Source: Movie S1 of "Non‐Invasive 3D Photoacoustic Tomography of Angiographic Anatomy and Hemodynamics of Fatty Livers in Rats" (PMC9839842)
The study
The authors image the livers of living, anaesthetised Zucker lean and obese rats through the abdomen with 3D photoacoustic tomography, without contrast agents, to study liver vessels, tissue properties and breathing-related dynamics.

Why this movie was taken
It is the feasibility test of dynamic imaging, in a lean rat under light anaesthesia. Pulsed 1064 nm light is absorbed mainly by haemoglobin, so bright structures are chiefly blood vessels. Single panel, volume rendering. Colour probably encodes depth, as in the paper's still renderings, but no colour key is shown. Signals from the same breathing phase are pooled over many breaths in a round-trip scan (10 s each way), so each frame is a phase of a composite cycle, not one moment in real time. The label gives phase as a fraction of the cycle period T (first frame 0.01 T, last 1.00 T); T in seconds is not given. Scale bars 5 mm.

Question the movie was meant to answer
Do the imaged vessels and tissue change in position, shape or signal over the breathing cycle, and if so where and when?

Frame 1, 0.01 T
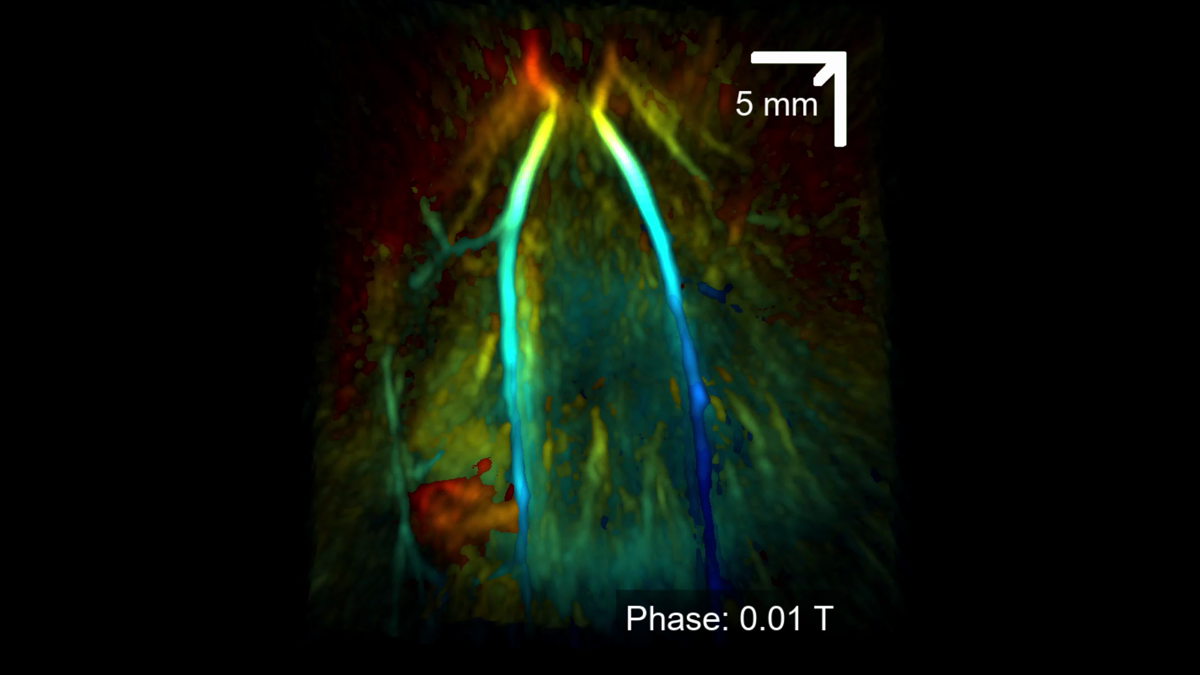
The system is the upper abdomen of a living, breathing lean rat: a muscular wall carrying its own vessels, with the blood-rich liver beneath and the diaphragm behind it. Haemoglobin supplies most of the contrast, so the image maps where blood is, though one wavelength cannot separate arteries from veins or measure flow.

Two long vessels dominate, lying about 2 mm apart at one end and diverging to roughly 10 mm at the other. Their near-symmetry about the midline suggests the cranial epigastric vessels, which in humans continue the internal thoracic vessels from behind the costal arch into the rectus sheath (PMC13179270) and probably do likewise here; if so, the narrow end is headward. One sends a forked side branch outward, and both shift depth code along their length. Their headward roots, expected to lie deepest, share the code of a sharp-edged patch beside the branched vessel's tailward part, so that patch is probably deep tissue, perhaps liver or gut, showing where the wall's own signal is weaker.

In normal inspiration the diaphragm contracts, pushes the liver tailward and moves the belly wall outward; expiration reverses this. The experiment asks whether that motion can be resolved here. At 0.01 T both main vessels are continuous and sharp, so pooled breaths align well at this phase. Without a stated phase zero, this frame cannot be assigned to inspiration or expiration; it is the reference position.

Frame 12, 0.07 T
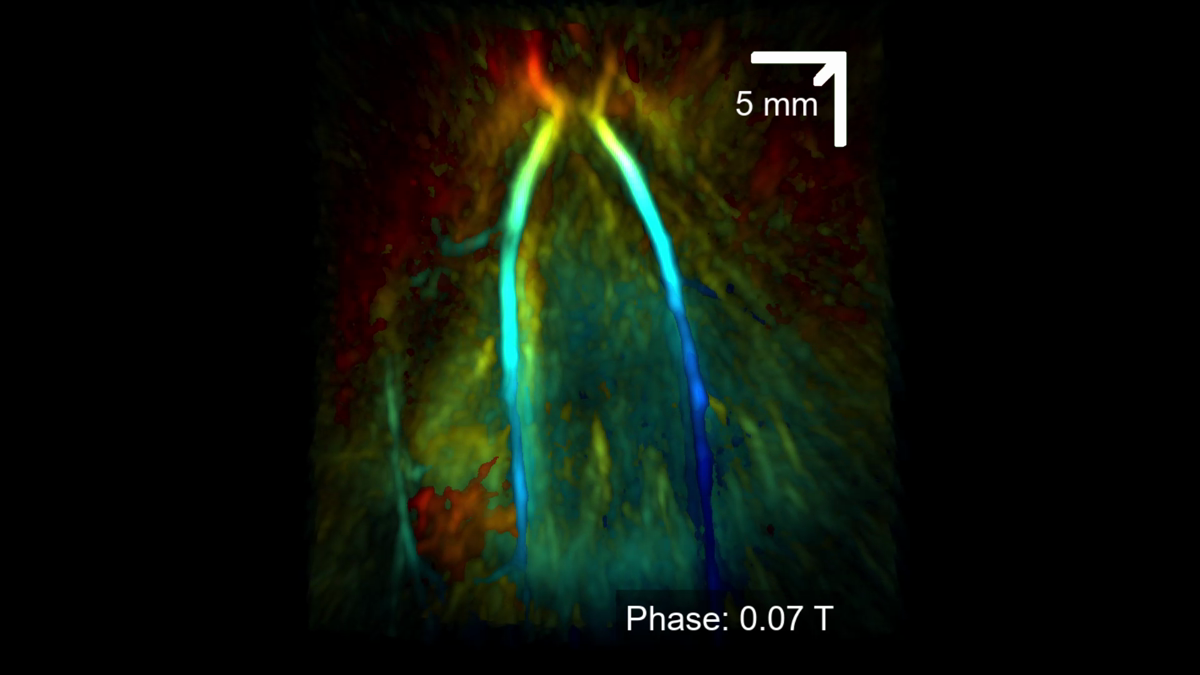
The upper abdominal wall has started to move with the breath, mainly at its headward end. The bend at the head of each presumed epigastric vessel shifts tailward by about 0.1-0.3 mm, and its brightest signal recedes by about half a millimetre, while the tailward lengths move less. Along much of the headward part of both vessels the depth code also slides tailward, so this stretch of wall is probably tilting or changing depth as well. The change builds gradually. A tailward push fits early inspiration, with the diaphragm contracting, but an expiratory recoil cannot be excluded until the cycle reverses.

The finer vessels flanking the headward end fade, and the forked tips of the side branch break up, while the main trunks stay continuous. These small vessels have probably not emptied so quickly: slight mismatch between pooled breaths would blur thin vessels first.

The deep patch beside the tailward trunk becomes more ragged and drifts tailward by a few tenths of a millimetre, in the same direction as the wall. Its outline also depends on the strength of the tissue signal above it, so the drift alone does not yet prove that deep tissue is moving.

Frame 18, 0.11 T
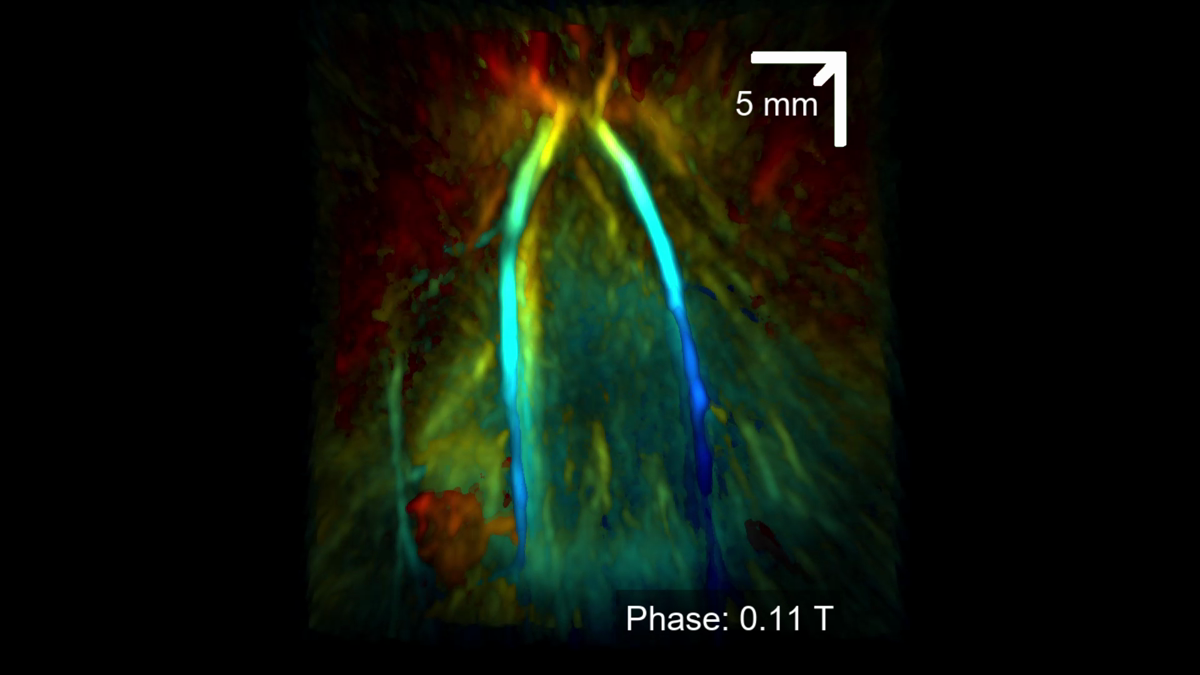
The headward abdominal wall keeps moving tailward, by about 0.2 mm in both trunks, while its layers also shift relative to one another. The branched vessel's headward end steadily separates into two parallel strands with different depth codes; the brighter inner strand lies about 0.5 mm nearer the midline than the vessel did at 0.01 T. The strands could be an epigastric artery and its companion vein being teased apart as the wall tilts, but pooled breaths caught at two positions would also double a vessel where motion is greatest.

The side branch goes on breaking up from its tip toward its root, while oblique strands between and beside the trunks become clearer, probably small vessels or vascularised muscle bundles. This selective loss and gain weakens my earlier idea that breath mismatch simply blurs thin vessels; changing overlap between wall layers fits better.

The deep patch is now compact, so its raggedness was transient, and it continues tailward by about 0.2 mm together with the midline tissue. Wall and deep tissue therefore appear to be carried the same way. Nothing has reversed, so inspiration remains unproven.

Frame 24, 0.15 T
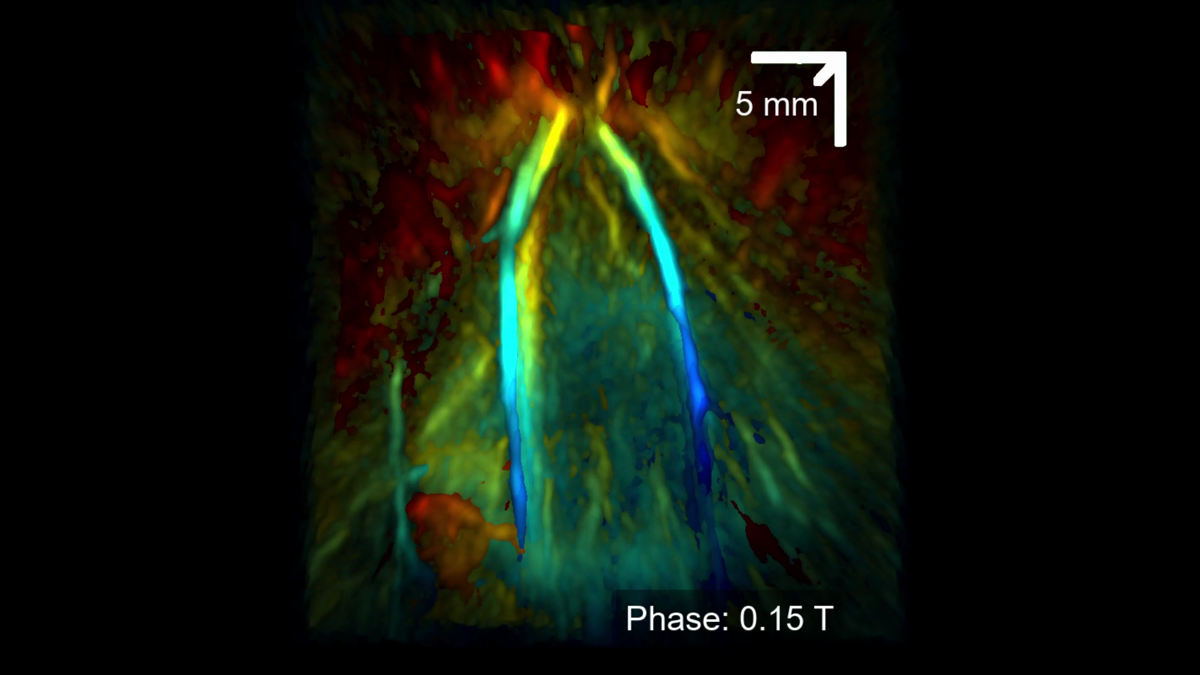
The headward abdominal wall keeps deforming in the same direction, so the breathing phase has not yet reversed. The unbranched epigastric trunk now joins in clearly: its bright headward end retreats tailward by about 0.3 mm, a slight bend develops below it, and its depth code slides tailward by roughly 1-2 mm. That code shift is much larger than the sliding, so this trunk is probably tilting or changing depth near the ribs.

In the branched trunk, the inner headward strand brightens and lengthens while its outer partner dims. That exchange slightly weakens my artery-and-vein idea: neither vessel need be filling or emptying if one trunk is passing between two positions and pooled breaths catch both. A real pair changing overlap remains possible.

Tailward, the lower trunks barely shift sideways, but beside the unbranched trunk the signal breaks into fragments while a neighbouring dark patch lengthens. The branched trunk's tailward code moves the opposite way from its headward code, toward that of the trunks' tail ends, as a tilting wall would show. The deep patch moves a further 0.2 mm or so tailward. The side branch is now little more than a stub, whereas neighbouring oblique strands sharpen, again favouring altered layering over general blur or blood loss.

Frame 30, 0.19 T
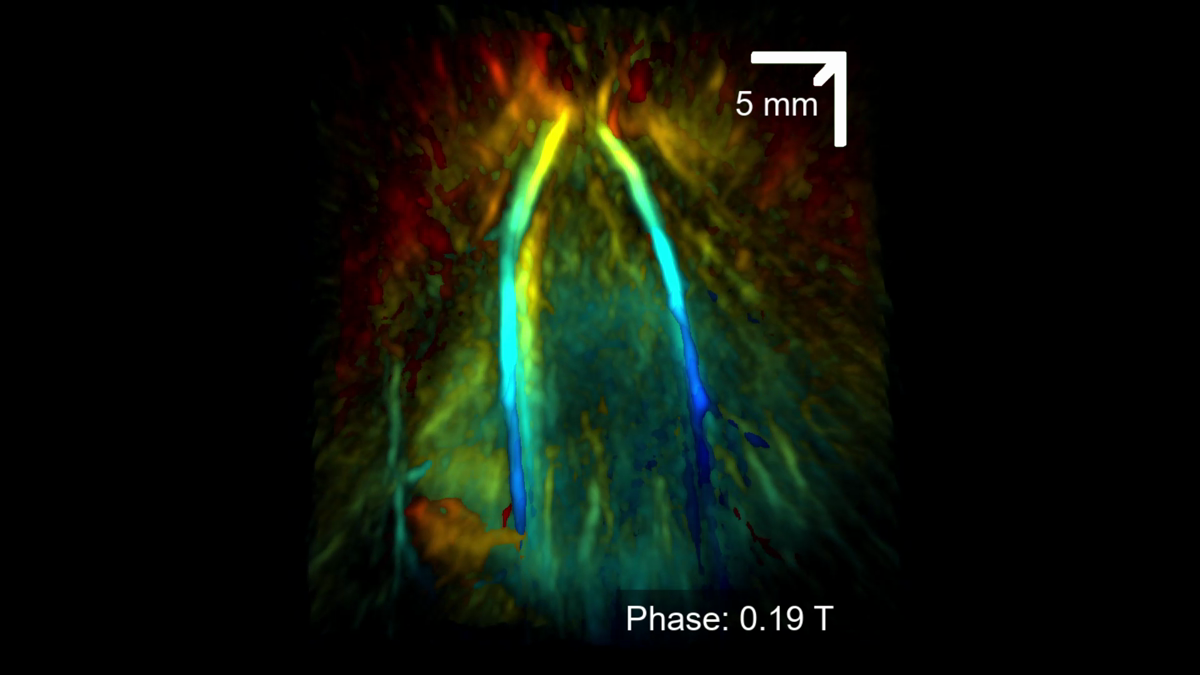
The headward abdominal wall is still being displaced, now more by tilting than by sliding. Both trunk heads move by only about 0.1 mm, but the depth code keeps sliding tailward, by up to 1.5 mm along the branched trunk and about 0.3 mm along the other. The branched trunk's outer headward strand progressively fades into the inner one, leaving almost a single tapered vessel with a smooth depth gradient, about half a millimetre nearer the midline than at 0.01 T. This favours one trunk having changed position over my artery-and-vein idea. The separate strand along the inner side of the trunk farther tailward persists, so it is probably another vessel or a vascularised muscle bundle.

Deep tissue moves too. The patch beside the tailward trunk shifts tailward by about 0.3 mm, flattens and changes depth code, while the dark patch opposite, which had been lengthening, shrinks to fragments. Deep tissue, perhaps liver, is probably being pushed tailward beneath the wall, although changed overlap could reshape the patch as well. A tailward push of both wall and deep tissue is what a contracting diaphragm would produce, though phase zero is not stated. The flanks dim broadly, more likely from pooling or display scaling than from blood loss.

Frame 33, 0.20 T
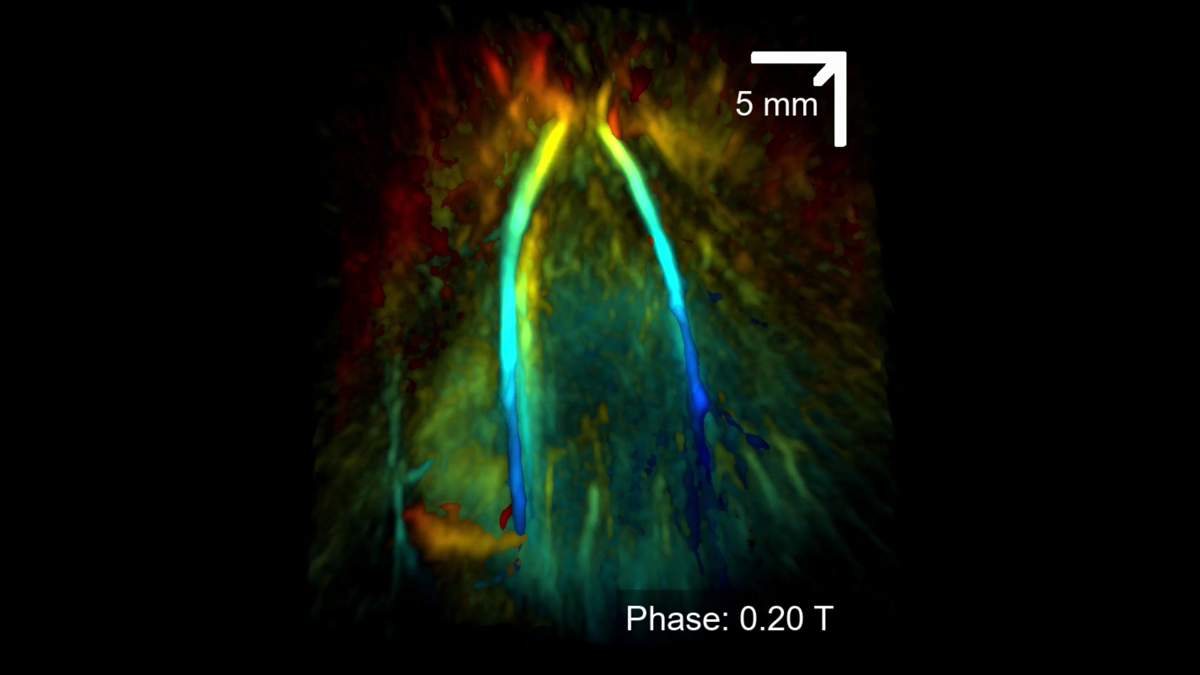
The branched trunk's bright headward end suddenly recedes tailward by about 0.3-0.5 mm in only about 0.01 T, but the wall itself hardly moves: the bend at that trunk's head, the rest of its course and both tailward lengths hold their places. Its depth code even slips slightly headward there. The change is therefore probably a loss of signal at the tip, through local tilt or a different mix of pooled breaths, rather than the vessel sliding. The unbranched trunk's slight bend smooths out, suggesting that its wall segment is realigning.

Oblique strands between the trunks and outside the branched one fade, which fits thin wall layers passing through overlap but could also reflect pooling. Beside the unbranched trunk, fragments begin to line up obliquely from its side, so this trunk may also carry a small branch.

The deep patch goes on shifting: its brightest part moves tailward by about 0.4 mm while its lower edge is lost, so it thins. The fragments opposite nearly vanish. Deep tissue is thus still travelling in the direction it has followed since the start, and nothing yet marks a reversal of the breath.

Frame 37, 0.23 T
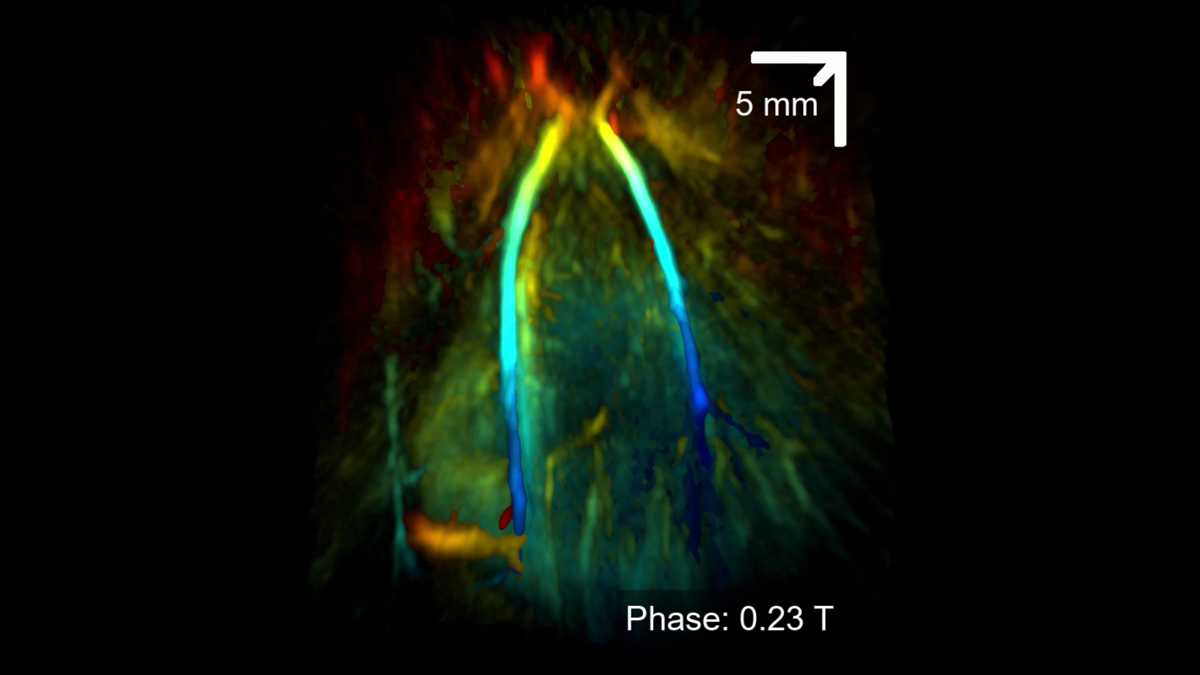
The trunks of the upper abdominal wall are nearly still in course, while deep tissue is moving at its fastest so far. The deep patch shifts tailward by a further 0.3-0.5 mm, brightens and tightens into a tapered band with a small fork beside the branched trunk. A deep layer travelling beneath a quieter wall fits viscera being pushed tailward; the band shape also leaves a vessel possible. The branched trunk's bright headward end recedes another 0.3 mm or so, whereas the unbranched trunk brightens headward and gains a thin extension, so the two tips disagree and say little about respiratory direction.

Fine vessels become more continuous in several places at once. The oblique fragments beside the unbranched trunk join into a side branch, which strengthens the branch idea, and a midline strand between the trunks links up. The branched trunk's own side branch, however, is at its shortest. Recovery is therefore selective. It may reflect better-matched breaths as the wall slows, or new layer overlap as the deeper tissue slides; new blood filling is not needed.

The trunks have not reversed, and the deep tissue is still going tailward, so the outward phase of the breath continues.

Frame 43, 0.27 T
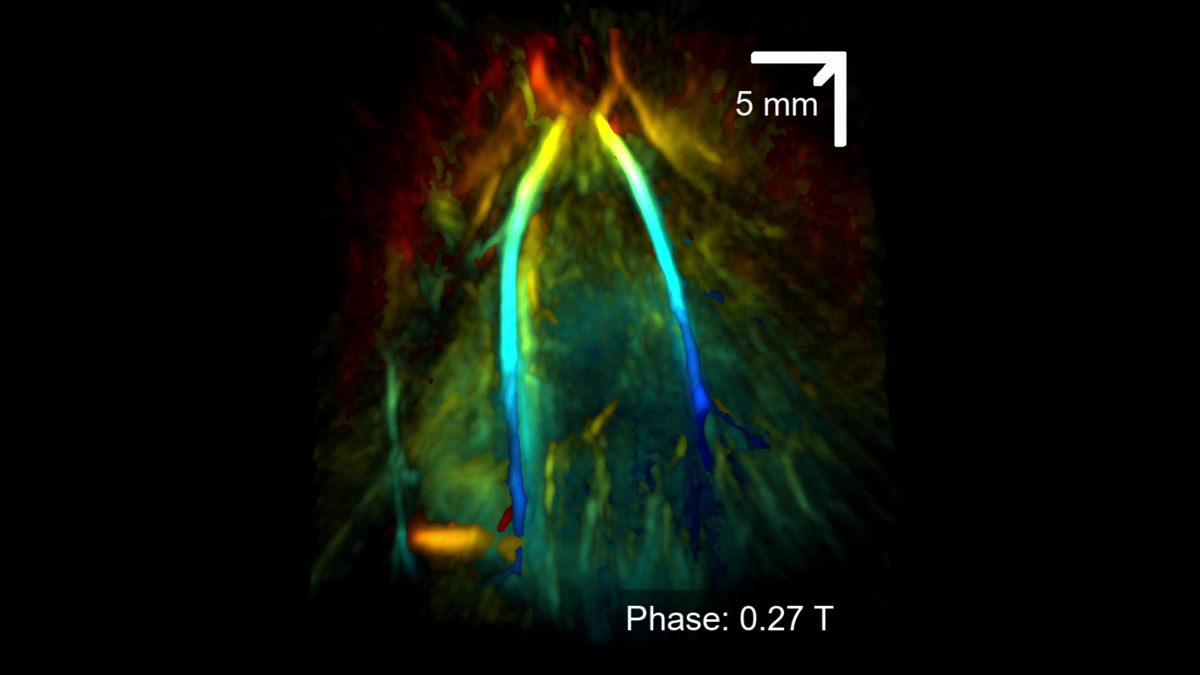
The upper abdominal wall is close to its displaced position and has not begun to return. Both trunk heads move by about 0.1 mm or less, and what movement there is remains tailward. The branched trunk's depth code slides another millimetre or so tailward, and the other's about 0.4 mm, so the headward wall is probably still tilting. The deep patch reaches its farthest tailward position so far, about 1.2-1.6 mm from where it began, and slows to about 0.2 mm in this interval while brightening further. Deep tissue is therefore probably near the end of its tailward push. If the diaphragm drives it, this would be late inspiration, though phase zero remains unstated.

The branched trunk's side branch, a mere stub since 0.15 T, progressively rejoins the trunk. A fine vessel also lengthens until it meets that trunk's headward end, and a thin oblique limb sharpens beside the other's, forming a fork. The side branch's reattachment at its old site argues that it was never lost or emptied, only hidden or blurred.

Recovery is not uniform: the midline strand breaks and the deep band separates from its fork, as layers moving over one another would produce.

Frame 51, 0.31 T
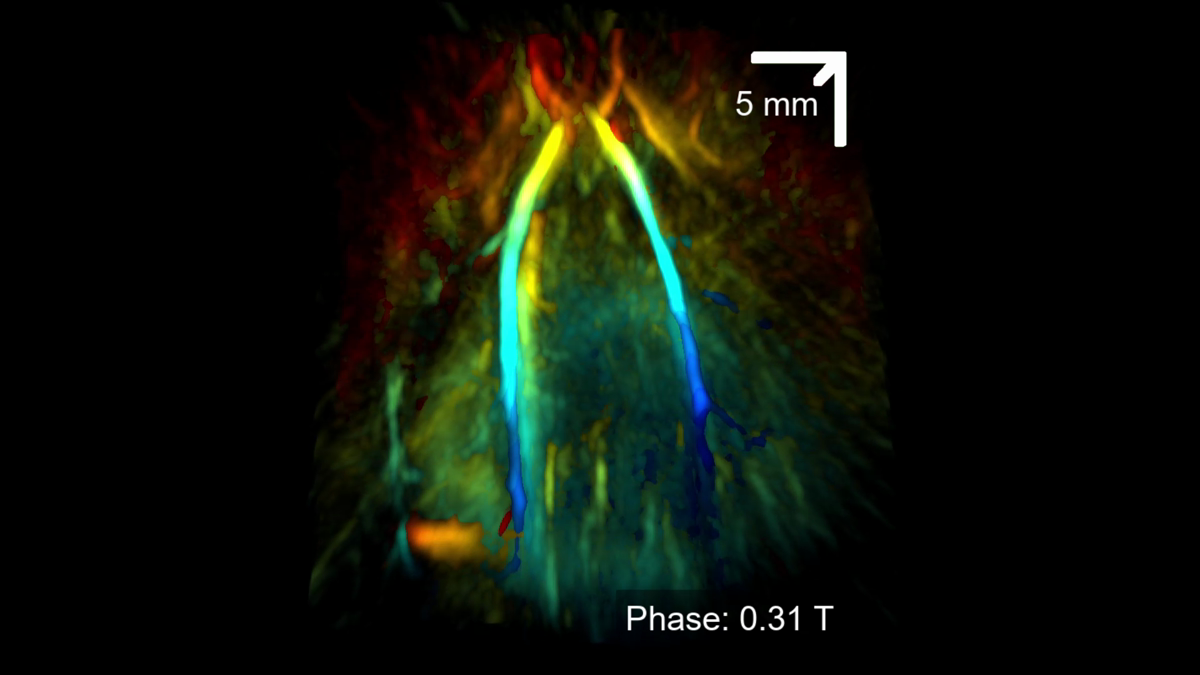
The headward abdominal wall reaches its greatest tailward displacement so far. The heads of both trunks move another 0.1-0.2 mm tailward, to about 0.6-0.8 mm from their positions at 0.01 T, and the depth code slides on by about a millimetre along the branched trunk and less along the other. A thin tip extends headward from the unbranched trunk, but the trunk behind it moves the other way, so this is probably signal crossing the display threshold rather than recoil. The deep patch has stopped: it stays at its tailward extreme. Deep tissue therefore seems to reach the end of its excursion slightly before the wall, as expected if the diaphragm pushes the viscera and the wall follows.

Beside the branched trunk, the inner strand steadily brightens and widens, and its reattached side branch persists. Outside the opposite trunk, a diffuse band sharpens into a thin, forked strand, probably a small vessel or vascularised muscle bundle better aligned between breaths now that motion is slow.

Tailward, the deep band shortens and the unbranched trunk's side branch breaks up toward its tip. Sharpening headward alongside fragmentation tailward shows that overlap still changes region by region.

